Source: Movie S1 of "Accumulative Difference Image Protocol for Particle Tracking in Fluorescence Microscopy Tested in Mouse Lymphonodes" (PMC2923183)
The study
The authors develop a segmentation and tracking program for small, roughly round targets in noisy fluorescence movies, assuming no particular type of motion. They test it on nanoparticles inside cultured cells and on lymphocytes in mouse lymph nodes.

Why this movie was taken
It is a nanoparticle example. Human lung epithelial cells (the methods name A30 cells) were given solid lipid nanoparticles carrying a fluorescent coumarin dye. The grey levels appear inverted, so fluorescent spots are dark on a pale background; the authors think such spots are probably endosomes holding many nanoparticles. It is a single panel, a 15 × 15 µm enlargement of a wider movie, with 120 frames. The green line is the program's computed track of one target (number 69), drawn on all frames; dark to light green means earlier to later. It is not a second dye. Timing is unsure: the methods give 0.85 s per frame for nanoparticles, but the linked figure labels its frames 0′ to 60′.

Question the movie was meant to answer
How does the selected spot move over time, and does the computed track match its positions?

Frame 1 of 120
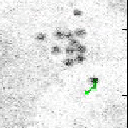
Human lung epithelial cells have taken up solid lipid nanoparticles, and the coumarin dye marks where that cargo now sits. Such particles are typically 100–200 nm across in other preparations (about 115 nm in PMC9918916, 170 nm in PMC10975733), so a spot close to 1 µm across is more likely an endosome packed with many of them, as the authors propose. In cultured cells generally, endosomes alternate between jostling in the crowded, actin-rich cytoplasm and being hauled along microtubules by dynein, usually toward the cell centre, or by kinesins, usually outward. They also meet, tether and fuse as they mature toward lysosomes. The movie asks which kind of motion one compartment shows, and whether the software follows it faithfully.

At the start, the cargo is already concentrated in twelve compartments. Most crowd into a loose group a few micrometres wide, some so close that they blur together; that could mean docking or mere overlap in projection. In the paper's wider movie of the same field, the group lies at the dim outer margin of a cell, about one nuclear diameter from the nearest nucleus, so it is peripheral rather than perinuclear. The tracked endosome lies apart from the group, still farther out, at the dark, early end of its computed path. That path predicts a bent excursion with a net shift of under 2 µm, away from the cluster, but no movement has been seen yet.

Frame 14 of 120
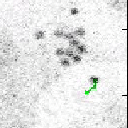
The endosomes are mostly held in place, shifting by fractions of a micrometre, and the tracked one has not yet left. Its dye stays at the early end of the computed path, within jitter, so the long stay there looks like a real pause, perhaps tethering or crowding without effective motor pull.

Its neighbours move independently, which rules out simple stage drift. Two endosomes at the lower edge of the group shift about 0.4 µm early, then mostly hover. One on the group's flank creeps about 0.5 µm inward, while the isolated one beyond the group moves only late. Even at 0.85 s per frame, the creep is about 0.05 µm/s, well below typical motor-driven runs in other cells, so stalled or opposing motors, or drag by moving cytoplasm, are plausible.

All twelve compartments persist. The group tightens in places without visible fusion.

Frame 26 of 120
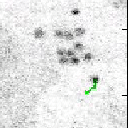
One endosome on the group's flank now separates from its neighbours, travelling about 1.1 µm toward the still-parked tracked one. It moves in stop-and-go fashion: steady until about frame 20, barely moving to frame 24, then on again. At 0.85 s per frame its net speed is roughly 0.1 µm/s, slow for microtubule motors elsewhere, but the pauses and consistent heading suggest brief pulls interrupted by obstacles or opposing motors. The endosome behind it drifts about 0.6 µm in a similar direction, mostly later. They might share a microtubule or be dragged by the same local cytoplasmic movement; neither is labelled.

The two had blurred together and now stand clearly apart, so that contact was overlap or reversible tethering, not fusion. The pairs left behind shift only slightly, and all twelve compartments persist. The tracked endosome remains at the path's early end, extending its pause while a neighbour only a few micrometres away travels.

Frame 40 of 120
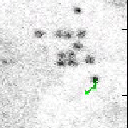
The endosome that had set off toward the tracked one loses momentum: it covers another 0.4 µm or so, nearly all by frame 35, then hovers. Its trailing neighbour shows almost no net shift. The two no longer move as a pair, which weakens the idea of a shared pull or a common drag. Detached motors or an obstacle could explain the stall.

Movement passes instead to the four compartments packed at the group's lower edge. They hold position until about frame 36, then three of them shift roughly 0.35 µm in about 4 s: the two left-hand ones move away from the upper row, while the lower-right one slides sideways toward its left-hand partner. The upper-right one hardly moves. The square therefore skews, one diagonal shortening from about 1.9 to 1.4 µm and the other lengthening from 1.25 to 1.6 µm, while most neighbouring members keep about 1 µm between centres. Such a change suggests bodies in contact, or loosely tethered, being sheared by a local push from motors, actin or cytoplasm, none of which is labelled. The right-hand endosome of the upper row also drops about 0.35 µm while the rest of the row holds, so this is not stage drift.

All four stay distinguishable, so fusion isn't evident. The tracked endosome is still parked at the dark, early end of its path, a long pause that the track represents correctly so far.

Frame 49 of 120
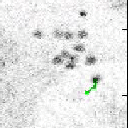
The four crowded endosomes now behave like a loosely linked cluster, wheeling clockwise by roughly a third of a right angle while their common centre barely moves. Each travels about 0.35–0.55 µm, gradually rather than in one jump, and the lower-left one also edges outward. Their order is kept and all four stay distinct, which fits tethering or a shared cytoskeletal enclosure turned by an off-centre motor pull or cytoplasmic shear; unrelated jitter would less readily produce a common rotation.

The isolated endosome beyond the group does something different. It jumps about 0.5 µm sideways between frames 40 and 41, hovers, then drifts toward the group from about frame 46. At 0.85 s per frame the jump reaches about 0.6 µm/s, within the range of motor-driven transport in other cells and the fastest step noted so far.

The trailing endosome shifts about 0.3 µm, while the row above stays nearly still. The tracked endosome remains parked, but it has wandered about 0.3 µm from its first position, sideways and away from the line of its path. The track's early end still lies over the edge of its dye; that much wander is smaller than one block of the drawn line.

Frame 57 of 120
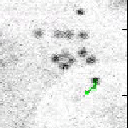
The four-endosome cluster keeps turning clockwise, now in a burst. It hardly moves until about frame 54, then its lowest endosome swings about 0.6 µm round the cluster by frame 57, while its right-hand member sinks and its left-hand one rises by about half that or less. Turning that stalls and restarts fits a tethered group pulled intermittently at its edge better than steady cytoplasmic flow. By frame 57 the dye forms a partial ring with a fainter upper member; motion during exposure or overlap could do this, so fusion isn't shown.

The trailing endosome also restarts. Most of its 0.6 µm shift falls between frames 52 and 54, at roughly 0.25 µm/s, closing on the stalled leader. Its heading resembles the leader's earlier run, so a shared microtubule used at different times is plausible again, though a shared simultaneous pull still isn't.

The tracked endosome comes back from its sideways wander by about 0.2 µm, mostly after frame 53, too little to call departure.

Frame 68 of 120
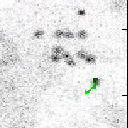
The four-endosome cluster finishes its turn in a burst and then stalls. Between frames 57 and 59 the lowest endosome sweeps about 0.8 µm toward the left-hand one, which rises as if giving way. Both then climb until about frame 63, and from there the four mostly hover. At 0.85 s per frame the sweep reaches roughly 0.5 µm/s, fast enough for motor-driven transport in other cells.

The other two members only sink slightly, so one link of the ring breaks, between the sweeping endosome and its right-hand neighbour. The remaining three neighbour spacings stay near 1 µm, so the ring opens into a bent chain of four rather than scattering. That weakens my picture of a group turning as a rigid unit; a motor pulling one endosome along while contacts or tethers hold the rest of the chain now seems likelier. All four are again distinct, so the ring was not fusion.

The trailing endosome settles about 0.3 µm nearer the stalled leader until their dye blurs together, possibly docking or just overlap. The tracked endosome creeps another 0.2 µm along its path, mostly by frame 62, and does not return; this is a slow, sustained drift rather than jitter, though it still lies close to the early end.

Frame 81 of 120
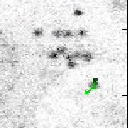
The tracked endosome's drift now becomes a slow departure: its dye moves about 0.4 µm along the computed path, mostly between frames 72 and 77, and has cleared the track's darkest end. Position and order along the track still agree. At roughly 0.1 µm/s at 0.85 s per frame, weak motor pull or loosening of a tether is plausible; neither is visible.

The trailing endosome reverses, stepping about 0.4 µm back between frames 72 and 75 and then creeping toward the right-hand pair of the four-member chain. The leader follows more gradually after frame 75, keeping about one compartment diameter behind, so the two may be docked or tethered, with one drawing the other along. The nearer endosome of the right-hand pair moves about 0.4 µm to meet them, mostly after frame 75. By frame 81 the chain of four, the trailing endosome and the leader form one nearly continuous string; contact is likely, but fusion isn't shown because separate centres remain.

The left-hand pair turns clockwise by about 40°: its upper member swings about 0.5 µm toward the right-hand pair while its lower one moves back and up by 0.4 µm. The upper member moves against the leader's drift, so these aren't one shared shift. The upper row barely moves.

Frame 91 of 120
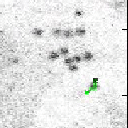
The right-hand pair of the former four-member cluster moves away from the upper row by about 0.45 µm, mostly between frames 84 and 88. Its two endosomes keep about 1 µm between centres throughout, although the lower one also swings about 0.5 µm sideways between frames 84 and 87. Steady spacing during unequal movement suggests that they are in contact or joined by a short, pivoting tether. At 0.85 s per frame the pair averages only about 0.1 µm/s, so weak motor pull or local cytoplasmic flow could drive it.

The trailing endosome goes the same way by a similar distance, with its clearest step (about 0.25 µm) between frames 89 and 91, and stays about one diameter from the pair. The leader and the lower-left endosome barely move, so the shift is local rather than stage drift. Leader, trailing endosome and pair show separate centres; the dye bridging at frame 81 was close contact or blur, not fusion.

The tracked endosome is nearly parked again. Its dye lies partway along the computed path, before the bend, so its departure is stop-and-go and the track still agrees.

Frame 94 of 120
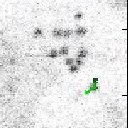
The leader endosome reverses, heading back toward the group for about 0.7 µm, roughly against its earlier run toward the tracked endosome. Most of the move falls between frames 91 and 93. At 0.85 s per frame it reaches about 0.4 µm/s, plausible for motor-driven transport. A switch between opposing motors would fit; vesicles carrying only dynein and a kinesin reverse in this way in vitro (PMC10662051). Elastic recoil from a released tether can't be excluded.

The trailing endosome moves later and in another direction, about 0.4 µm away from the upper row, mainly after frame 92. The leader swings from beside it to nearly above it, yet their spacing stays close to 1 µm, as if one pivoted around the other. That argues against one shared drag and fits a lasting contact or short, flexible tether; two centres remain, so no fusion is evident.

The isolated endosome resumes its drift toward the group, by about 0.3 µm. The thin line beside the lower-left endosome follows an image row, so it is probably a scan artefact rather than a membrane tubule. The tracked endosome stays parked partway along its path.

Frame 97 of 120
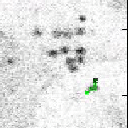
The isolated endosome now makes the clearest move: it shifts about 0.5 µm sideways by frame 96, fastest in the first step, then turns toward the group for about 0.3 µm. At 0.85 s per frame it reaches about 0.4 µm/s, plausible for motor transport. The sharp turn could mean switching between filaments, though neither track nor motor is visible.

The leader's reversal runs down. It gains about 0.4 µm toward the upper row and the left-hand pair, in shrinking steps, as expected if its motors detached or a stretched tether relaxed. The trailing endosome also reverses, moving about 0.3 µm after it and keeping about 1 µm from it. Its dye blurs with the neighbouring pair's upper endosome around frame 96, but their spacing hardly changes, so the two sit side by side, probably touching, and the blur is not fusion. The fine line now crossing to the leader again follows an image row, so it isn't evidence of a tubule.

The tracked endosome stays parked near the bend, still on its computed path.

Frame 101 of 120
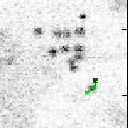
The trailing endosome keeps going in its reversed direction, travelling about 0.35 µm toward the upper row and, in the last step, sideways toward the left-hand pair. At 0.85 s per frame it averages about 0.1 µm/s, with steps of no more than about 0.2 µm/s, so a weak motor pull and passive drag are both plausible. The leader makes a similar shift, about 0.3 µm, in much the same direction. Their spacing stays close to 1 µm throughout, so the two travel together; a tether, steric pushing or a common microtubule could link them, and fusion isn't evident. The right-hand pair shifts much less, which argues against stage drift.

The isolated endosome steps back from the group by about 0.2 µm by frame 98, then hovers, so its approach was not a committed run toward a partner.

The tracked endosome is still essentially parked by the bend: a drift of about 0.15 µm toward the later end is within its jitter, and the computed track still covers its dye.

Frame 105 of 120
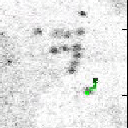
The tracked endosome leaves its pause by the bend and covers about 0.55 µm, mostly between frames 101 and 104, then slows at the bright, late end of its computed path. At 0.85 s per frame it averages about 0.2 µm/s, faster than its earlier creep and plausible for a brief motor-driven pull, though release from a tether could look similar. Direction and order still match the track, although the drawn line partly covers the dye.

The right-hand pair turns clockwise by roughly 45°: the lower endosome edges toward the left-hand side first, and the upper one swings the opposite way from about frame 102. Their opposing sideways shifts rule out a common drag, and their spacing hardly changes, as expected if they pivot around a contact or short tether; fusion isn't evident.

The leader and trailing endosomes drift together by about 0.3 µm toward the upper row and the left-hand pair, still about one diameter apart. The isolated endosome withdraws about 0.35 µm from the group, mainly after frame 103. The upper row holds, so these are local movements.

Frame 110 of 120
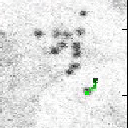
The endosomes rearrange in small, separate pairs. In the left-hand pair, the member nearer the leader rises about 0.3 µm toward the upper row in a single step between frames 105 and 106, then creeps about as far sideways, while its partner stays almost still. At 0.85 s per frame, that step is roughly 0.3–0.4 µm/s, so a brief motor pull is plausible, with elastic release another possibility.

The right-hand pair keeps turning clockwise, by about another 20°. Its upper endosome withdraws about 0.3 µm from the trailing one, and its lower endosome edges sideways, mostly after frame 106. This opens a clear gap of about 0.4 µm and ends a contact, or near-contact, that had lasted since about frame 80, so such links can persist for some 20 s and still let go. The opposite turns of the two pairs rule out a common drag.

The leader and trailing endosomes only jitter; their dye bridges, with two centres still visible, so fusion isn't shown. All twelve compartments persist. The tracked endosome stays parked at the late end of its path, as the track predicts.

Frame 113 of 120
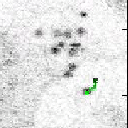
The trailing endosome sets off again, moving about 0.6 µm toward the left-hand pair and slightly toward the upper row, nearly all after frame 111. At 0.85 s per frame it reaches roughly 0.3–0.4 µm/s, plausible for a short motor-driven pull. The heading resembles its move at frames 99–101, so it may be reusing a filament, though none is labelled. The leader stays within about 0.2 µm of its place, so the trailing endosome slides beneath it rather than towing it. Their spacing remains about one compartment diameter, as if the moving endosome rolled or pivoted round its neighbour. Two bodies are clear again by frame 112, so this contact, held since about frame 60, has not ended in fusion; the leader's flattened outline at frame 113 is probably motion during scanning.

The right-hand pair stops turning clockwise: its lower endosome edges about 0.2 µm outward first, then the upper shifts about 0.3 µm sideways, in the trailing endosome's general direction. Local cytoplasmic movement could contribute, but the left-hand pair and upper row hold. The tracked endosome remains parked at its path's late end.

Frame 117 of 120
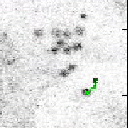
The trailing endosome continues its run toward the left-hand pair, another 0.6 µm or so. At 0.85 s per frame it averages about 0.2 µm/s, quickest in the first step. Continued travel on one heading favours motor pull over random jostling, though no motor or filament is labelled. The leader creeps about 0.25 µm the other way, yet their spacing grows only from about 0.9 to 1.2 µm, roughly one compartment diameter, because the trailing endosome travels partly round it. They may still touch, so a short link can't be excluded, but fusion isn't shown. The leader's rounder outline from frame 114 fits the earlier flattening being a scanning effect.

The right-hand pair resumes its clockwise turn by roughly 20°: its lower endosome shifts about 0.4 µm in the trailing endosome's direction, mostly by frame 116, while its partner holds. Local flow could contribute, but the partner's stillness makes a common drag unlikely.

All twelve compartments persist, and the tracked endosome remains parked at its path's late end, as computed.

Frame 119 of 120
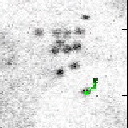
The right-hand pair pulls apart: its two endosomes move in opposite directions, opening their spacing from about 1.2 to 1.9 µm. Both move 0.3–0.35 µm between frames 117 and 118, then slow. They had stayed about one compartment diameter apart since about frame 8, through several turns, so this looks like the sudden breaking of a contact that lasted roughly 90 s. At 0.85 s per frame each moves at roughly 0.4 µm/s, so separate motor pulls are plausible, though recoil after a stretched link breaks would look similar. The opposite headings rule out a shared drag, and the long contact did not end in fusion.

The trailing endosome's run has stalled beside the left-hand pair, about 1 µm from its upper member and shifting by little more than jitter, and the leader holds. The isolated endosome drifts about 0.3 µm sideways. All twelve compartments persist.

The tracked endosome stays parked at its path's late end, its dye centred perhaps 0.2 µm off the drawn endpoint. Overall it shows long pauses with short moves, which the track follows closely.

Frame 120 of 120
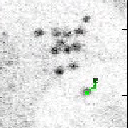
The endosomes make no clear new move in this last step, which fits a population that spends most of its time held in place, by crowding, tethering or balanced motors. The separated right-hand pair stays about 1.8 µm apart without springing back, so a strong elastic link between them is unlikely, although one frame is a short test. The trailing endosome remains stalled beside the left-hand pair. The isolated endosome shifts about 0.2 µm toward the group, too little to distinguish from jitter, especially as its outline was flattened one frame earlier.

The tracked endosome's dye now surrounds the drawn endpoint, so the 0.2 µm offset at frame 119 was probably jitter or noise. Across the movie it made a slow creep and one quicker step between long pauses, ending under 2 µm from its start, and the track matched that order. All twelve compartments remain distinct, with no fusion shown. Motors and tethers remain inferred, because neither was labelled.

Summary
Lung epithelial cells hold the coumarin-labelled nanoparticles in twelve compartments, each close to 1 µm across and probably endosomes. The paper's wider movie of the same field places them at a cell's dim margin, about one nuclear diameter from the nearest nucleus. In other cells, such compartments are moved by microtubule motors and held back by crowding and tethers. Here, most pause for long periods and move in short steps, often while staying beside a neighbour. The times below assume 0.85 s per frame, about 100 s in all.

One endosome leaves its neighbours around frames 14–26 (11–21 s), stalls, then reverses at frames 91–93 (about 77 s). Four crowded endosomes skew and turn together at frames 36–57 (30–48 s). One then sweeps past at frames 57–59, and the ring opens into a bent chain. The chain parts gradually into two pairs after about frame 88 (74 s). The trailing endosome travels toward the left-hand pair at frames 111–117 (94–99 s), and the right-hand pair breaks apart at frames 117–118 (about 99 s), its members moving in opposite directions. All twelve compartments persist, with no fusion shown.

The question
The selected endosome moves in a stop-and-go way, ending about 1.5 µm from its start. It stays at the early end with about 0.3 µm of wander (frames 1–53), drifts slowly back onto the path (frames 53–72), creeps about 0.4 µm (frames 72–77), nearly pauses before and near the bend (frames 78–100), steps about 0.55 µm (frames 101–105), and then parks at the late end (frames 105–120). The computed track matches these positions in order. The wider movie shows the same endosome without the drawn line; there its centre stays about 0.15 µm from the path on average and never more than about 0.3 µm.

The movie answers the question clearly for path and order, but only partly for precision. The line is drawn in blocks almost 0.5 µm wide, so it hides the early wander. Absolute sizes are uncertain: this panel is stretched sideways by about a quarter relative to the wider movie, whose stated 120 µm width would make every distance two to three times larger. That width would give a nucleus about 40 µm across, which seems too large, so the 15 µm scale is likelier. Speeds also depend on the uncertain frame interval; half a minute per frame would make them about 35 times slower, and motors would not be needed to explain them. This isolated target is also an easy test.

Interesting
1. The upper row of four endosomes stays within about 0.7 µm of its starting places, and three of them within 0.4 µm, while endosomes only 1–3 µm away travel farther. The row may be anchored to cytoskeleton or ER, or lack active motors. I am confident of the difference, not the cause. Labelling microtubules, actin and ER, then depolymerising each filament system, would test it.

2. Neighbouring endosomes settle about 0.9–1.0 µm apart, close to one compartment diameter, and their centres almost never come nearer than 0.8 µm. Such spacings last: about 90 s for the right-hand pair, about 50 s for leader and trailing endosome, and about 25 s for trailing endosome and right-hand pair. Bodies at different depths would sometimes overlap in projection, so these are probably real contacts between neighbours in one thin layer. They roll, pivot and sometimes break. Filamentous tethers join late endocytic organelles in other cells (PMC8186482), but none is seen here, and crowding could also hold neighbours together. Fast 3D imaging with two-colour cargo and a Rab5, Rab7 or LAMP1 marker would show contact and any content mixing.

3. The leader reverses, then travels back with the trailing endosome close beside it, suggesting opposing motors, with one endosome perhaps carrying another. Vesicles with only dynein and a kinesin reverse in vitro (PMC10662051). This is tentative, because tether recoil or cytoplasmic flow could contribute. Imaging labelled microtubules while inhibiting dynein or kinesin would test it.

